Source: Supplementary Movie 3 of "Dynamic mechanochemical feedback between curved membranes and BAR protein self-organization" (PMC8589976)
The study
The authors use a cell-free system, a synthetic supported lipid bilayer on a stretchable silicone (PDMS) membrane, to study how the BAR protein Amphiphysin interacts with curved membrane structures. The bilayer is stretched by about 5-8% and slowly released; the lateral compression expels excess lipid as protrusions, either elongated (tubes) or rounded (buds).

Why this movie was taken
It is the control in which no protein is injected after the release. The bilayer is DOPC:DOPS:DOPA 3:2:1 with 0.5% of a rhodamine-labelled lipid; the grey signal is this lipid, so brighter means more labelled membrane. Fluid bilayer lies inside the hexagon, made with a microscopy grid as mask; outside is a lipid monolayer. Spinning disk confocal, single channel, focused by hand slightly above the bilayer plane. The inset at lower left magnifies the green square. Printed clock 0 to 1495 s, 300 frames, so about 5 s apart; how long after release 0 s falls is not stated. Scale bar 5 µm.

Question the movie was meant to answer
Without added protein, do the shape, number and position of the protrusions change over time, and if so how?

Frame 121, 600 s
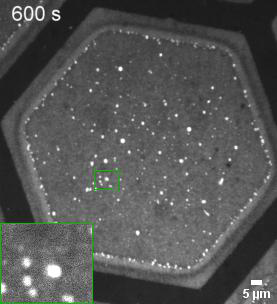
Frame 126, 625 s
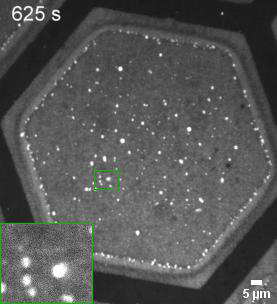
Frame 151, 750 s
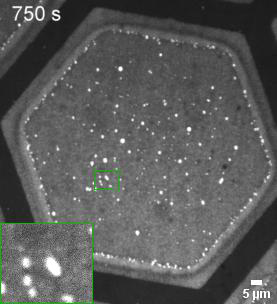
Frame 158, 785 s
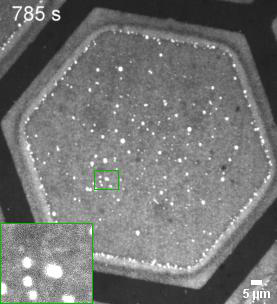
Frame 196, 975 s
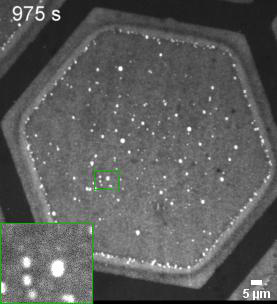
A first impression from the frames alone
Rounding may occur in two phases: a rapid loss of length, then a slow relaxation. Seen: the longest views stay near 5 µm up to 585 s, then do not exceed about 3.6 µm in 630-750 s, and fall slowly to about 3 µm near 785 s and 2.6 µm near 990 s. More than a micrometre of maximum length is thus lost in under about a minute, after nearly ten minutes with little change. Inference: this could be a threshold event, such as loss of a distal segment, onset of swelling at one point, or a drop in local tension, followed by slow water-limited rounding. Smooth swelling would not predict a step. Chance tilt could mimic one, because full-length views are intermittent.

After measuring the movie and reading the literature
Membrane tubes may snap shorter, then round slowly
One membrane tube kept its full length for nearly ten minutes and then shortened, but the movie cannot tell a sudden jump from a gradual decline that starts late; in a sister control with protein-pinned tubes filmed once per second, two of two measured tubes lost about a fifth of their length within seconds as a bulge appeared, then shrank slowly.

What could not be shown comes first. A sudden step in the free tube of Movie 3 is undecided; no test of cause was possible; and the clear snap comes from two tubes pinned by Neutravidin, in one experiment.

When a stretched bilayer is released, surplus lipid is pushed out as tubes that wave about on one anchor. The first reader noticed that one such tube in the no-protein control seemed to lose over a micrometre of length near ten minutes, then to round slowly.

The plateau and later loss are real. The longest views stay near 5 µm until 585 s, and none reaches 4.2 µm in 590-750 s (24 of 118 frames before, 0 of 33 after). Steady shortening from the start fits badly; a late onset fits well. The step does not follow. The stated 3.6 µm ceiling is broken by a 4.0 µm view at 685 s, and the frames from 590 to 630 s contain no long view. A continuous decline from 585 s fits within 3-7 AIC units, a count-based resampling test gives p=0.33, and at a lower quantile the step model moves elsewhere. The operator also refocused at 585 s. Refocusing alone does not explain the loss: equally bright earlier frames show 4.8-5.1 µm, and a second tube shortened only at about 870-910 s. That asynchrony, from one tube, speaks against a bilayer-wide tension drop.

Movie 5 offers a cleaner view, because Neutravidin on a biotinylated bilayer holds tubes in the image plane and frames come once per second. Two of two measured tubes snapped. The left one held 31 pixels, fell to 26.7 in one frame and 23 within nine seconds as an end bulb appeared, then crept to about 15. The right one went from 46 to 40 in one frame and 36 in six seconds as a central bead appeared, then crept to about 27. Object intensity shows no large loss at the event, but the left tube is 12% dimmer later and the right one had swung by 20% before, so conservation of membrane is only rough. A third small rod rounded without a bulge seen in sampled frames. Movie 4 gave no clear step.

The shape sequence is seen; water entry, area exchange and any role of pinning are untested. The paper already says tubes were stable for some minutes and then 'progressively shortened, widened'. The fast bulge is not in the passages or figures read, but Supplementary Fig. 2 was not available. Bulging of membrane tubes is known physics. Deciding the free-tube case needs fast, unsaturated z-stacks of protein-free tubes.

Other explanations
1. Late but continuous shortening, time constant about 250 s. For: predicts about 4.3 µm at 640 s and 4.0 at 685 s (4.0 seen); within 3-7 AIC units; count test p=0.33; agrees with the paper's 'progressively'. Against: maximum test p=0.037. About 45%.
2. Chance tilt and the 585 s refocus sharpen the apparent step. For: coincidence, nine-frame gap, only about 20% of earlier frames reach 4.2 µm. Against: equally bright earlier frames gave 4.8-5.1 µm; tube A unaffected. Contributor 50%; sole cause of the lasting loss under 5%.
3. Loss of a distal segment. For: whole tubes do detach here; projected area of long views falls from 5.6-6.2 to 4.2-5.1 µm2, although rounding at constant membrane also lowers projection. Against: thicker rod, no fragment in sampled frames. Not closed; about 10%.
4. Bilayer-wide tension drop. Against: tube A out of step (1 tube). About 3%.
5. Smooth decline from time 0. Against: linear AIC worse than the continuous late onset by 48-73, exponential by more. Under 5%.
For Movie 5: Neutravidin-biotin pinning, or the different lipid mix (DOPC with Cap-Biotin), causes the bulge. Open, about even.

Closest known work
PMC8589976 (opened; source) is nearest: same plateau, shortening, widening, rounding. Left as new: only the seconds-long bulge event in 2 of 2 measured pinned tubes of Movie 5.
PMC4490354, Kosmalska 2015 (opened, passages): tubule and cap shapes set by stored area and volume; no single-tube rounding kinetics in the passages read.
Staykova 2013 Phys Rev Lett (not opened; cited): closest theory; may already contain discontinuous tube-bud transitions.
PMC7018976 (not opened; abstract): beads on nanotubes from heterogeneity and tension.
PMC13217610 (not opened; abstract): tubular networks from supported membranes.
Bulging and pearling of membrane tubes are established knowledge.

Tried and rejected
Integrated intensity as a membrane-loss test in Movie 3 (clipped near 254 until about 1290 s); clipping in Movie 5 was not checked. Automatic search for other tubes: most hits were edge puncta and some extents merged objects; tube B was lost in many frames, sites C and D were mostly short; only tube A was usable throughout. Frames at 395-410, 755, 790 and 1140 s were left out of fits as defocus or presumed threshold failures; the 1140 s value (3.71 µm, very bright background) was not inspected by eye. Bulge index in Movie 3: widest section 7-10 px before and 8-12 after, overlapping, no steady bulge. Movie 4 trace: lengths fall from 40-52 to about 30 px over frames 60-115 with large focus swings and a later 40 px outlier. Scale bars of Movies 4 and 5 could not be measured, so lengths stay in pixels.

